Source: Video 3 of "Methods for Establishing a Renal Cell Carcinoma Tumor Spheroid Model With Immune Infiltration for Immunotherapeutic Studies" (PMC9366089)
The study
The authors set up methods to form spheroids from human clear cell renal cell carcinoma, add immune cells to them, and use them to test immunotherapies.

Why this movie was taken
It belongs to a live spheroid killing assay. A 2-day-old spheroid made from 10,000 RCC7 cells (PD-L1-positive human line) sits in a round-bottom, cell-repellent well. Assay conditions were no PBMCs, non-activated allogeneic PBMCs (peripheral blood mononuclear cells from healthy donors) or IL-15-activated PBMCs (100,000 per well, 10:1), each untreated or with the anti-PD-1 antibody nivolumab or pembrolizumab. The file has no condition label; the many small cells around the spheroid indicate that PBMCs were added, but their activation and any antibody are unsure. Single panel: 4x Incucyte brightfield (grey) with propidium iodide (red, enters dead cells) overlaid; red background was corrected against spheroids without PBMCs. Images about every 2 h; printed clock 0 to 5 d 14 h. No scale bar.

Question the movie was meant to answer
Do the spheroid's shape and its red dead-cell signal change during culture, and if so when and where?

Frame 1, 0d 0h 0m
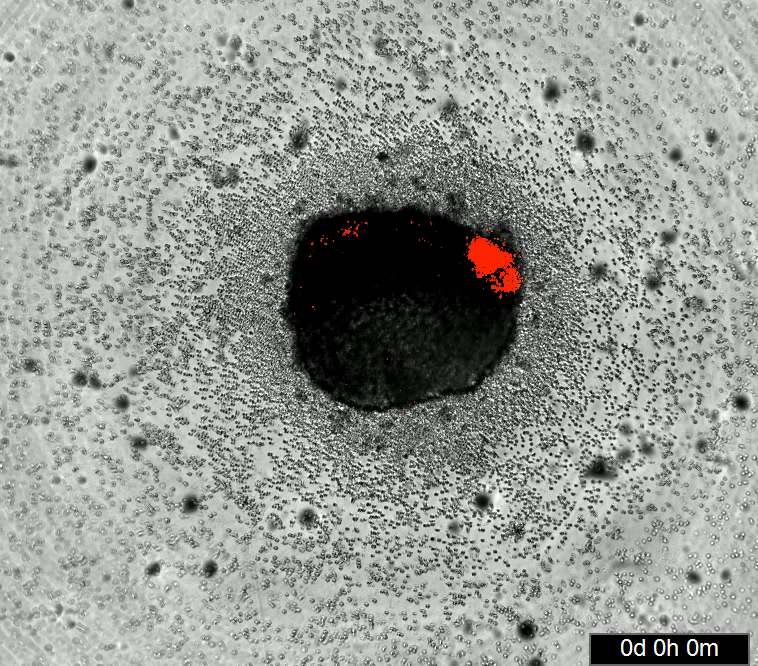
RCC7 renal carcinoma cells, unable to attach to the cell-repellent well, have held on to one another and built a compact tumour-like mass, now surrounded by many small single cells, presumably donor PBMCs. In such co-cultures, T and NK cells must reach the tumour surface, recognise targets and deliver perforin and granzymes. PD-L1 on RCC7 can restrain PD-1-positive T cells, the brake nivolumab and pembrolizumab release; mismatched donor HLA can itself provoke T cells. Propidium iodide reports the outcome, binding nucleic acids once a membrane fails, though it does not say which cell type died.

At the start the spheroid is cohesive, with a sharp margin, but blocky rather than round; one half blocks nearly all light, so it is probably thicker or more tightly packed than the other. The PBMCs are mostly separate and crowd densest around the tumour, which settling down the curved well floor would explain without chemotaxis. Death is already present but local: one large propidium iodide patch at a corner of the dense half, plus scattered specks along its edge. Earlier damage or trapped dead cells could account for the patch. So could killing that began before the first image, because two companion spheroids without small cells around them start free of visible dye. Either way it serves as the baseline. Its marginal position does not suggest a necrotic core, although deep signal could be hidden by the thick tissue.

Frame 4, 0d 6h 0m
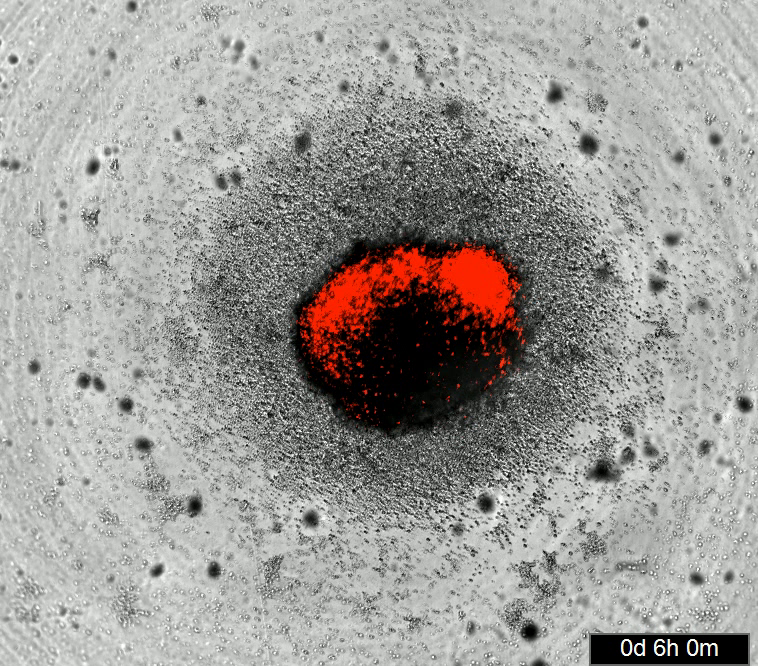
Membrane failure is spreading through the spheroid's outer region within hours. Propidium iodide first strengthens at the original patch and at a second focus on the opposite corner of the dense half, then the two join along that margin; by 6 h the band runs down one flank, with specks over the rest. This outside-first pattern fits PBMC attack. Its speed would suit NK cells or already activated T cells better than resting alloreactive T cells, which usually need days of priming. However, PBMCs surround the whole tumour while death is lopsided, so contact alone does not explain it. Slow dye entry into cells already damaged at the start could contribute.

The PBMCs have drawn into a broad, dense halo, leaving the outer well sparser, and some stragglers now form small clusters; settling and adhesion could do both. The halo itself stays almost free of dye. The tumour remains cohesive but slightly smaller and rounder, with a fuzzier edge, and its paler half has darkened, probably from compaction, tilting or overlying PBMCs.

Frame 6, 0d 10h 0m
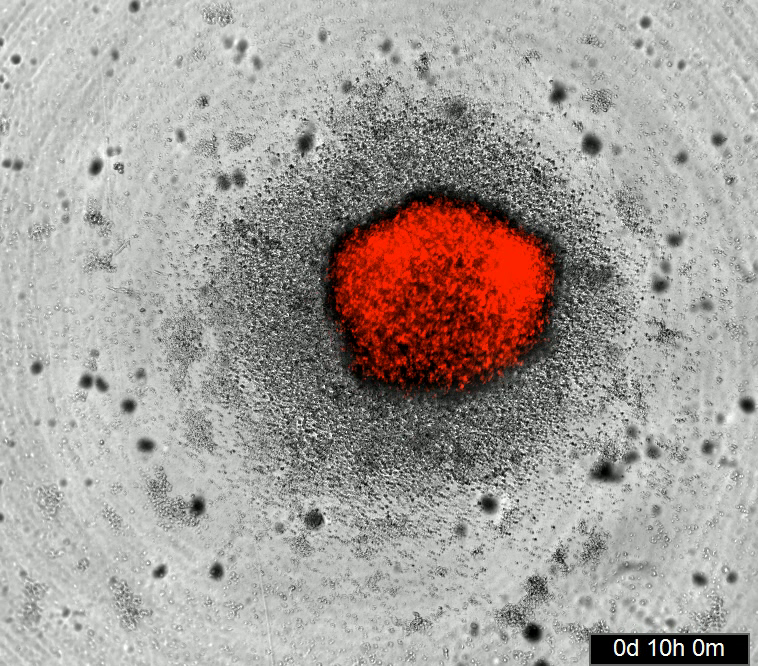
Membrane failure is no longer confined to one flank of the tumour. By 8 h the dead band has widened, and isolated propidium iodide specks are multiplying across the opposite half. By 10 h they nearly fill the spheroid's outline, while the original corner stays strongest. Cells fail at many scattered sites as well as beside the band, which fits many separate lymphocyte attacks over the surface better than one travelling front. It also weakens the objection that death was too lopsided for contact killing. Continued dye entry, or stress unrelated to PBMCs, could still contribute. Signal over the middle may come from the surface facing the camera, so it does not prove the core is dead.

The tumour shifts within the well but does not shrink further or break up, so adhesion is outlasting membrane integrity. A thin, dye-poor rim remains, perhaps attached PBMCs or surviving tumour cells. The surrounding PBMCs still largely exclude dye, arguing against general toxicity, and their halo has become patchier at its outer edge.

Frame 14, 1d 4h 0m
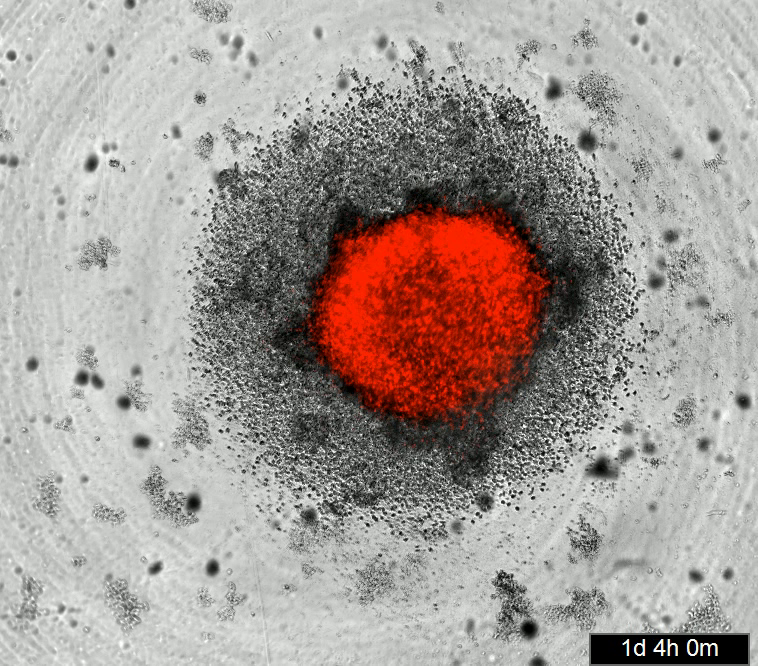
Membrane failure is now consolidating into a shell around the tumour, and the initial lopsidedness is fading. By 16 to 18 h the strong propidium iodide zone reaches from the original corner to the opposite flank, and by 1 d 4 h it wraps most of the margin, leaving a weaker centre and one slower, speckled side. A dead outer layer seen edge-on would look like this, which supports killing from the surface inward, although poor dye penetration could also keep the centre dim.

The tumour has not shrunk; it is rounder and slightly larger, with a ragged edge. Dye specks now enter the formerly dye-poor rim and stray just beyond it, so outer cells may be loosening as they die, or attached PBMCs may be dying too.

PBMCs gather into dark clusters that appear and shift within the halo, and several now abut the tumour. Such clustering often accompanies lymphocyte activation, but passive adhesion remains possible. Most of the halo still excludes dye.

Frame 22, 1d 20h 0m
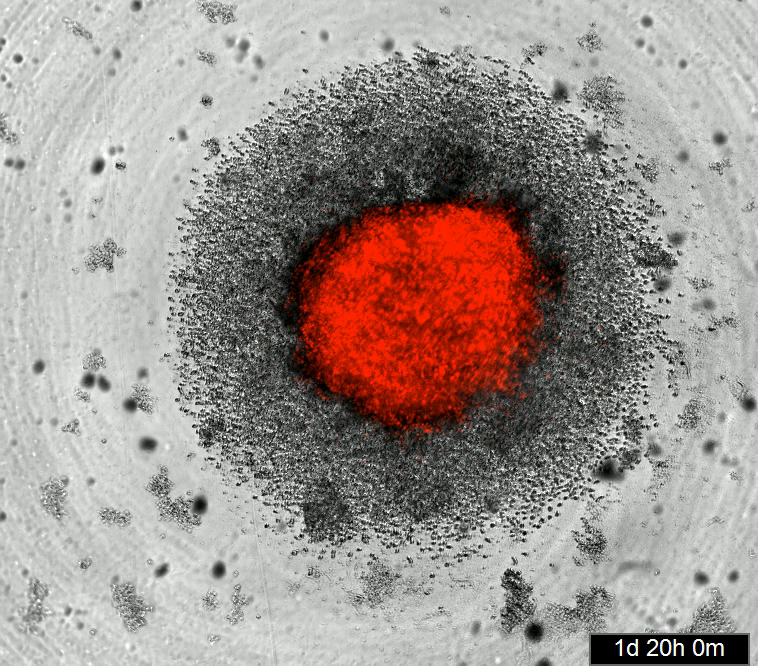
Membrane failure now extends across the tumour's whole face, so the shell pattern is disappearing. The weak centre persists until about 1 d 10 h, then fills with propidium iodide, and by 1 d 18 h to 1 d 20 h it nearly matches the margin; the slower flank catches up too. Killing may have moved inward, or cells on the camera-facing surface may have died later. Dye could also be reaching deeper cells that were already dead, and the near-saturated overlay hides remaining differences.

The tumour neither shrinks nor disperses. Its dye-positive outline instead grows by about an eighth, one side flattens and the shape becomes more angular. Its dead cells apparently remain bound together, while a dark, dye-poor rim of PBMCs or loosened tumour cells persists and grows with it, so the mass is already broadening slowly.

The PBMC halo widens by 5 to 10% and rounds out, still largely excluding dye. Lymphocyte enlargement, division or outward crawling could explain this, as could passive spreading. Persistent clusters within it fit activation but do not prove it.

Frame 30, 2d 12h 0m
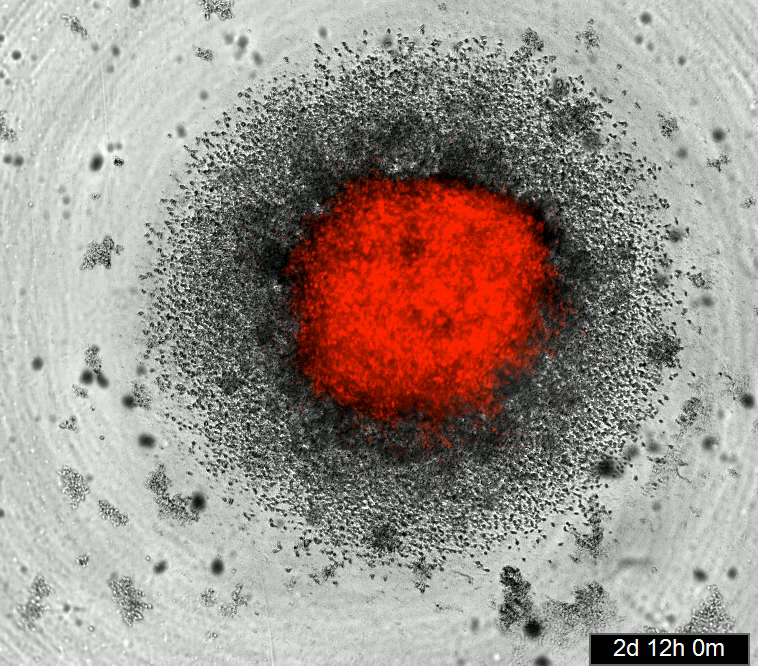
Across the tumour's face killing appears close to its detectable limit, and the main change is now loosening and outward growth at the margin. Propidium iodide already covered the face, and its near-saturated texture only fluctuates. A small dim spot in the upper tumour persists, perhaps from overlying PBMCs, surviving cells or fading nucleic acid in old corpses. The dye-positive area grows by about 18%, and the opaque outline, with its dark collar, by slightly more. From about 1 d 22 h, and more densely by 2 d 2 h, dead cells or fragments also scatter into the halo along the lower edge, where adhesion is probably weakening. Some could be dead PBMCs, and swelling or flattening of the dead mass could also enlarge the area. The bulk still holds together.

The PBMC halo spreads by only a few per cent, on all sides, and reaches some outlying clusters. Its outer cells look coarser and more separated, while cells near the tumour form a darker, dye-poor collar. Activated lymphocytes enlarging, dividing and crawling would fit this, but single divisions cannot be resolved. A large cluster in the lower halo disperses after 2 d 4 h, so these aggregates are reversible.

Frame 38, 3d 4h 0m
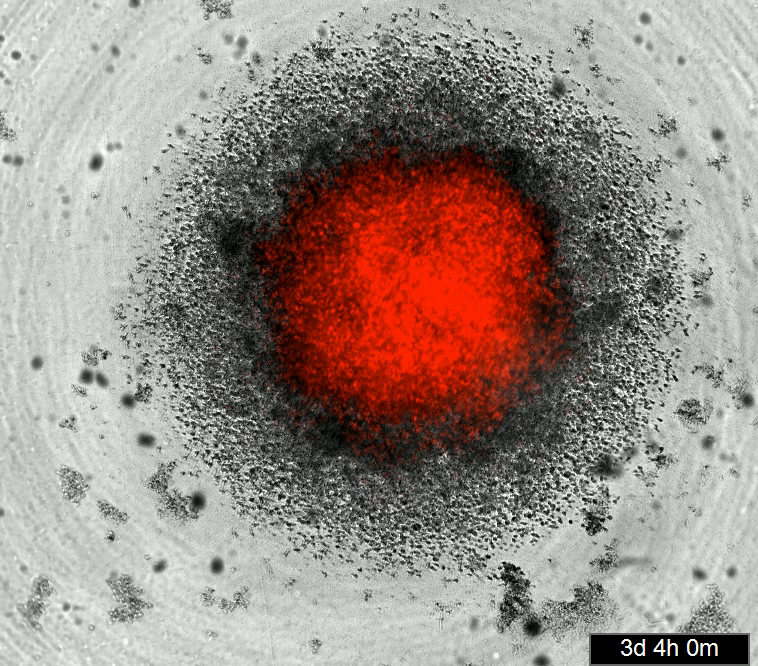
The dead tumour is slackening into a broader, rounder mass, and its pattern of death has reversed: the centre is now brightest with propidium iodide, fading into a speckled margin. The dye-positive area grows by about a fifth, mostly after 2d 18h, and the opaque outline by about a quarter, so the dark, dye-poor collar thickens as well. Corpses losing adhesion and slumping outward would thin the edge while the deeper middle stacks more labelled nuclei. Newly dying cells in the collar, whether PBMCs or loosened tumour cells, could also extend it, and infiltrating PBMCs could shade it.

The dim upper spot fills in by about 2d 18h, and only a fainter one is seen at 3d 0h. This argues against fading nucleic acid and favours late-dying cells or PBMCs that moved away. Dye entering deeper could also brighten the centre.

The PBMC halo widens only slightly, so its spread is slowing. Dark clusters still come and go against the tumour, and most PBMCs exclude dye, so many outlive their probable targets.

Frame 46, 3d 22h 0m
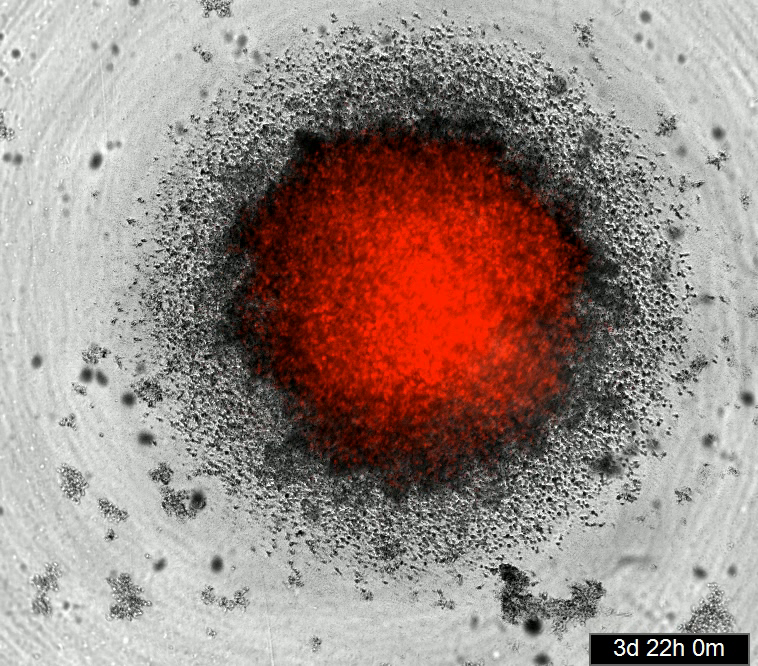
The dead mass keeps broadening into territory the PBMCs occupied. Its propidium iodide area grows by about a quarter, unevenly: a dim, speckled fringe extends from the lower edge by 3d 12h, the left flank bulges around 3d 14h, and these lobes then merge into a rounder outline. The margin becomes broad and dim, while the brightest central zone dips slightly and then recovers. Corpses slumping into a thinner layer fit the dim margin. However, total dye signal also rises by roughly an eighth, so newly dying cells may contribute. The saturated centre makes this uncertain, since corpses leaving it would raise the visible total too. Dye loss from old nuclei, or PBMCs overlying the margin, could also dim the edge.

The PBMC halo hardly widens, so the band of dye-excluding cells narrows from the inside. PBMCs may be joining the mass and some dying there, which would add signal that is not tumour killing. Lymphocyte expansion has probably slowed or is balanced by loss. Dark clusters still rearrange at the tumour edge, and most halo cells still exclude dye, so PBMC death is not widespread.

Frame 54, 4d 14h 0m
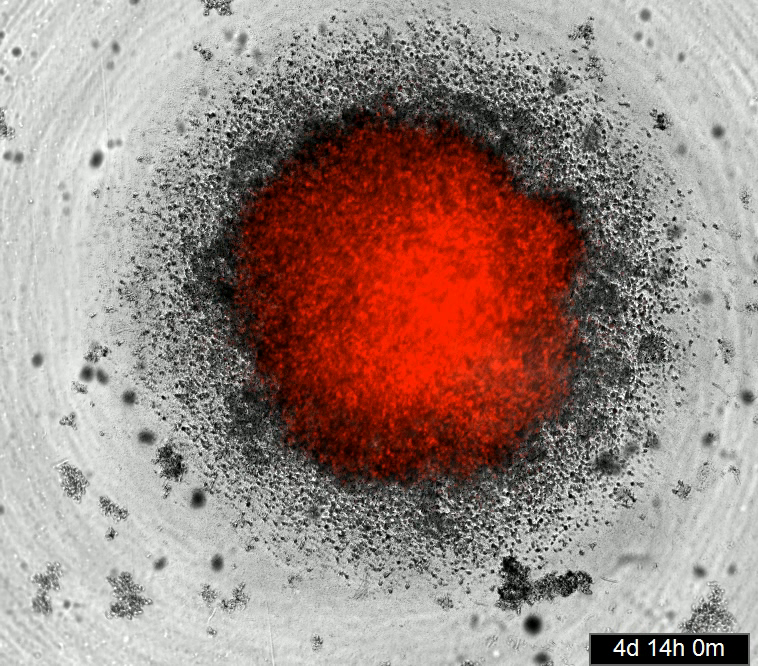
Dye is now invading the collar of a mass whose outer limit has almost stopped moving. The opaque outline grows by only about 3%, yet the propidium iodide area grows by about a sixth, as the dim lower fringe and the dark rim fill in. Late death of PBMCs or loosened tumour cells in the collar would do this. Corpses packing together, or living PBMCs moving off labelled tissue, could do so too. The bright centre also enlarges, so the signal as a whole is still rising.

The border is meanwhile remodelled by dark lobes that come and go: one at the lower flank around 4d 0h, and a speckled one at the upper edge at about 4d 6h that is gone by 4d 8h. Lobes that appear and retract within hours look more like living PBMC clusters attaching, pulling and dispersing than passive slumping, so PBMCs probably shaped some of the bulges I attributed to slackening corpses.

Beyond the halo, a few PBMC clusters contract into darker, tighter clumps while nearby ones hardly change, so a general focus shift is unlikely. Such local contraction implies that some PBMCs remain motile and adhesive. The halo keeps its extent and mostly excludes dye, but becomes patchier as its cells aggregate, without clear net expansion.

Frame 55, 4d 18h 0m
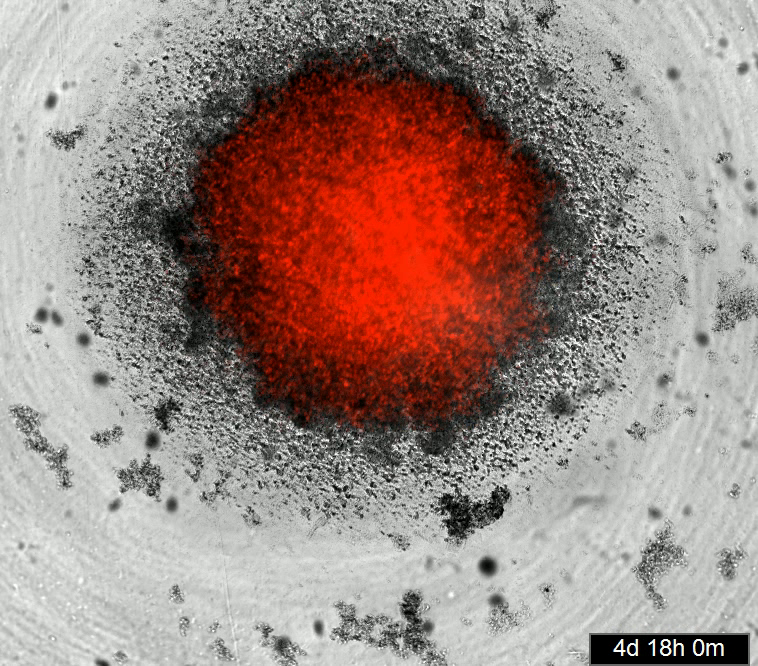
The dead mass does not broaden over these 4 h, while the living PBMCs around it keep regrouping. Its propidium iodide area is almost unchanged and the bright centre keeps its place. The notch at its upper right fills in, leaving a rounder outline, which corpses settling or loosened cells joining the edge would explain. Dark, dye-poor clumps now sit against the lower flank, where the dead margin looks shaded, and fit PBMC clusters docking there.

The large aggregate at the lower halo edge shortens by about a quarter as its side arm folds up, and several lower-left clusters move toward the halo while those on the right barely move. Cell–cell adhesion with active contraction would compact the aggregate, and crawling or sliding down the curved floor could carry the others inward. However, the whole field also jumps, as it does in companion wells at the same moment. The plate was therefore probably handled and loose clusters may have been nudged, so this is weak evidence for chemotaxis. Most halo PBMCs still exclude dye, so no late wave of PBMC death is evident.

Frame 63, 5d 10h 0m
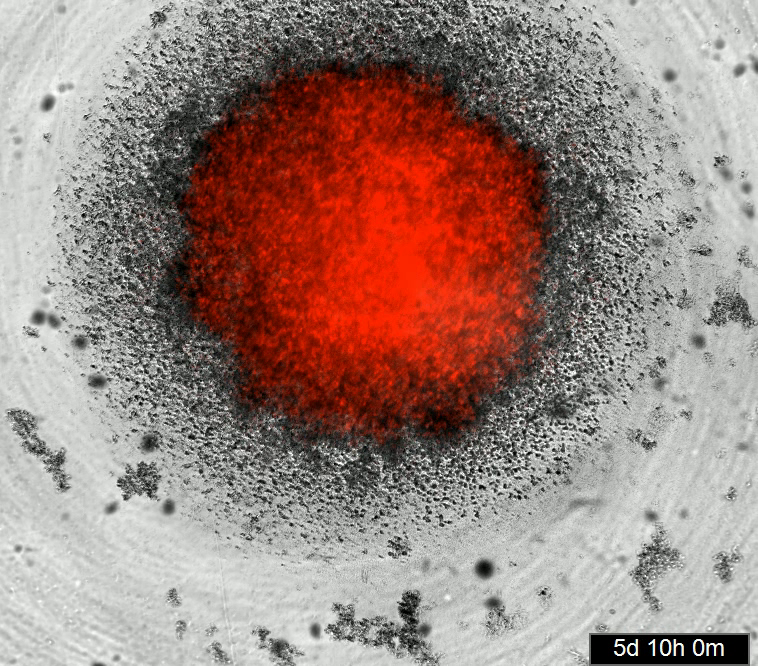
Living PBMC clusters are now being drawn into the dead mass, which shows that some of its late outline is lymphocyte material. The large aggregate at the lower halo edge rounds up by 5d 0h, crosses the halo, docks on the tumour's lower margin at 5d 4h and is a dark lobe of it by 5d 10h. A smaller lower-left cluster leaves its place between 5d 6h and 5d 8h, but dark material already sat at the nearest margin, so whether it docked or simply dispersed is unclear. The docking comes about 10 h after the field jumped, and clusters farther out stay put, so a jolt to the plate explains it poorly. Adhesion and traction by motile halo PBMCs probably pull the aggregate in; sliding down the curved floor may help, and chemotaxis remains unproven.

The docked lobe gains faint propidium iodide by 5d 8h, from dying PBMCs, engulfing corpses or overlap with labelled tissue. Across the whole mass the dye-positive area still grows, by about a tenth, roughly twice as much as the opaque outline, so dye continues to fill the rim. The halo evens out and its outer edge moves outward by about 7%, resuming the spread that had paused; motile or dividing PBMCs, or displacement by the growing mass, could cause this. It shows only sparse, faint dye specks, so most PBMCs still appear membrane-intact.

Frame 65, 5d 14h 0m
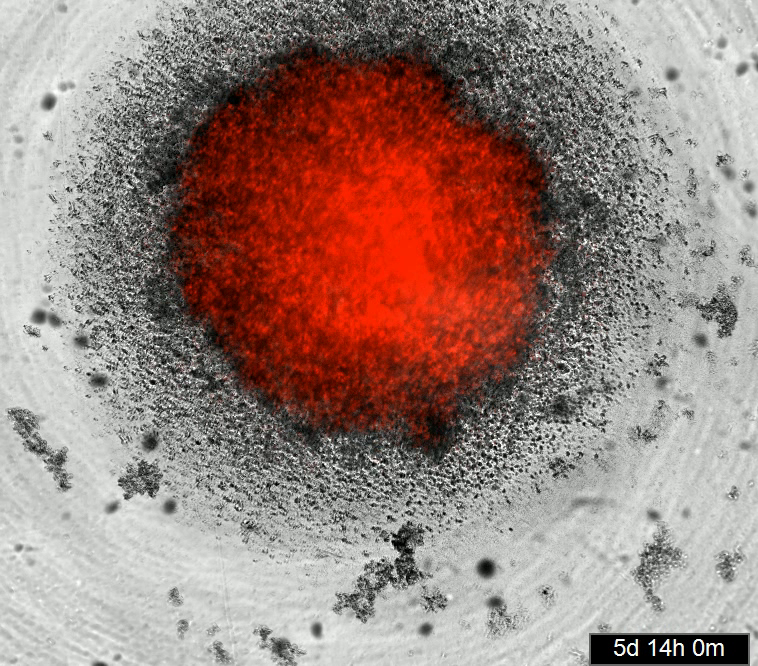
Another PBMC aggregate is being recruited, this time from outside the halo. Between 5d 10h and 5d 12h it moves inward to the halo's lower edge, where it apparently merges with a small cluster already there, then almost stalls. Its compact head leads and looser arms trail, as expected if cells at the front pull an adherent clump, though sliding down the curved floor could look similar. Several neighbouring clusters hardly move, which argues against a common drift or a broad chemotactic response.

The lobe that docked earlier becomes a dye-poor point by 5d 12h, then shows more propidium iodide at its base by 5d 14h, from PBMC death or overlap with corpses. The mass rounds out as its lower-left notch fills, with little net growth. Its membrane-failed cells remain aggregated, while most halo PBMCs still exclude dye: the end state is a dead, slackened tumour among largely intact PBMCs. Two companion spheroids without small cells end compact and nearly dye-free, which supports a role for the PBMCs here. Those spheroids started smaller, carry no condition label and were used for the dye background correction, so neither the killing mechanism nor an antibody effect is proved.

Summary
RCC7 cells hold on to one another as a tumour-like mass, while donor PBMCs, presumably, settle around it. If T or NK cells recognise the tumour, they can kill it by contact; propidium iodide then marks cells of either type whose membranes have failed.

At 0d 0h death was a patch at one corner plus specks. It spread along one flank by 6 h, scattered across the tumour by 10 h, formed a bright margin around a weaker centre by 1d 4h and covered the face by about 1d 20h. The mass did not disperse. It broadened slowly from the first day, its margin visibly loosening from about 1d 22h. A dark collar formed around it and the centre became brightest. From about 3d 22h the opaque outline changed little, while dye went on filling the collar to the end.

The PBMCs gathered into a halo within 6 h, widened it slowly until about 3d, held it, and widened it again by about 7% after 4d 18h. They mostly excluded dye throughout. Their clusters kept rearranging, and after 5d 0h at least one docked on the dead mass. This sequence fits PBMC killing from the surface inward, followed by loss of tumour cohesion, but the cause is inferred.

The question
Yes, both change. The movie answers when and where clearly for the projected outline and signal, but only partly for the tumour itself. Dead-cell signal rises fastest in the first 10 h and covers the face by 1d 20h: from a corner (0d 0h), to a margin-weighted disc (1d 4h), to the whole face (1d 20h). More than half of the final dye-positive area is added after that, at the margin. Shape changes from blocky to rounder by 1d 4h, then the mass broadens and becomes irregular (3d 4h, 4d 14h), ending at nearly three times its starting projected area (5d 14h). Overlay saturation and the lack of depth information hide the core, and late area may include PBMCs.

Companion movies help with cause. Two spheroids without small cells stay compact and nearly dye-free. Two others with small cells gain dye slowly and end with about a quarter of this dye-positive area. A third follows almost the same course as this one. PBMCs are therefore probably needed, and their activation state may set the speed; this well behaves as IL-15-activated PBMCs would be expected to. That is a guess: the files carry no labels, spheroid sizes differ, and the dye background was corrected against PBMC-free spheroids. No antibody effect can be read from this movie.

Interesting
First, most of the broadening comes after the face is already dead (1d 20h onward), and dye later fills a collar that was first dark and dye-poor (4d 14h). Corpses may lose adhesion and slump, or PBMCs may join the mass and some die there. The broadening is certain; its cause is not. Differently labelled tumour cells and PBMCs, imaged by confocal or light-sheet microscopy, would separate these.

Second, the death pattern reverses from bright margin (1d 4h) to bright centre (3d 4h onward). This could mean thinning edges, delayed core death, or dye loss from old nuclei. I am confident of the reversal but only weakly favour thinning, because the total signal keeps rising. Sections stained for cleaved caspase-3 and fresh dye at set times would test it.

Third, PBMC clusters act selectively: one crosses the halo and docks after 5d 0h, and another moves inward by 5d 12h while neighbours stay put. Active traction is plausible, chemotaxis weakly supported. Minute-scale imaging with actomyosin or chemokine-receptor inhibitors, and with dead PBMC clusters as a sliding control, would tell.

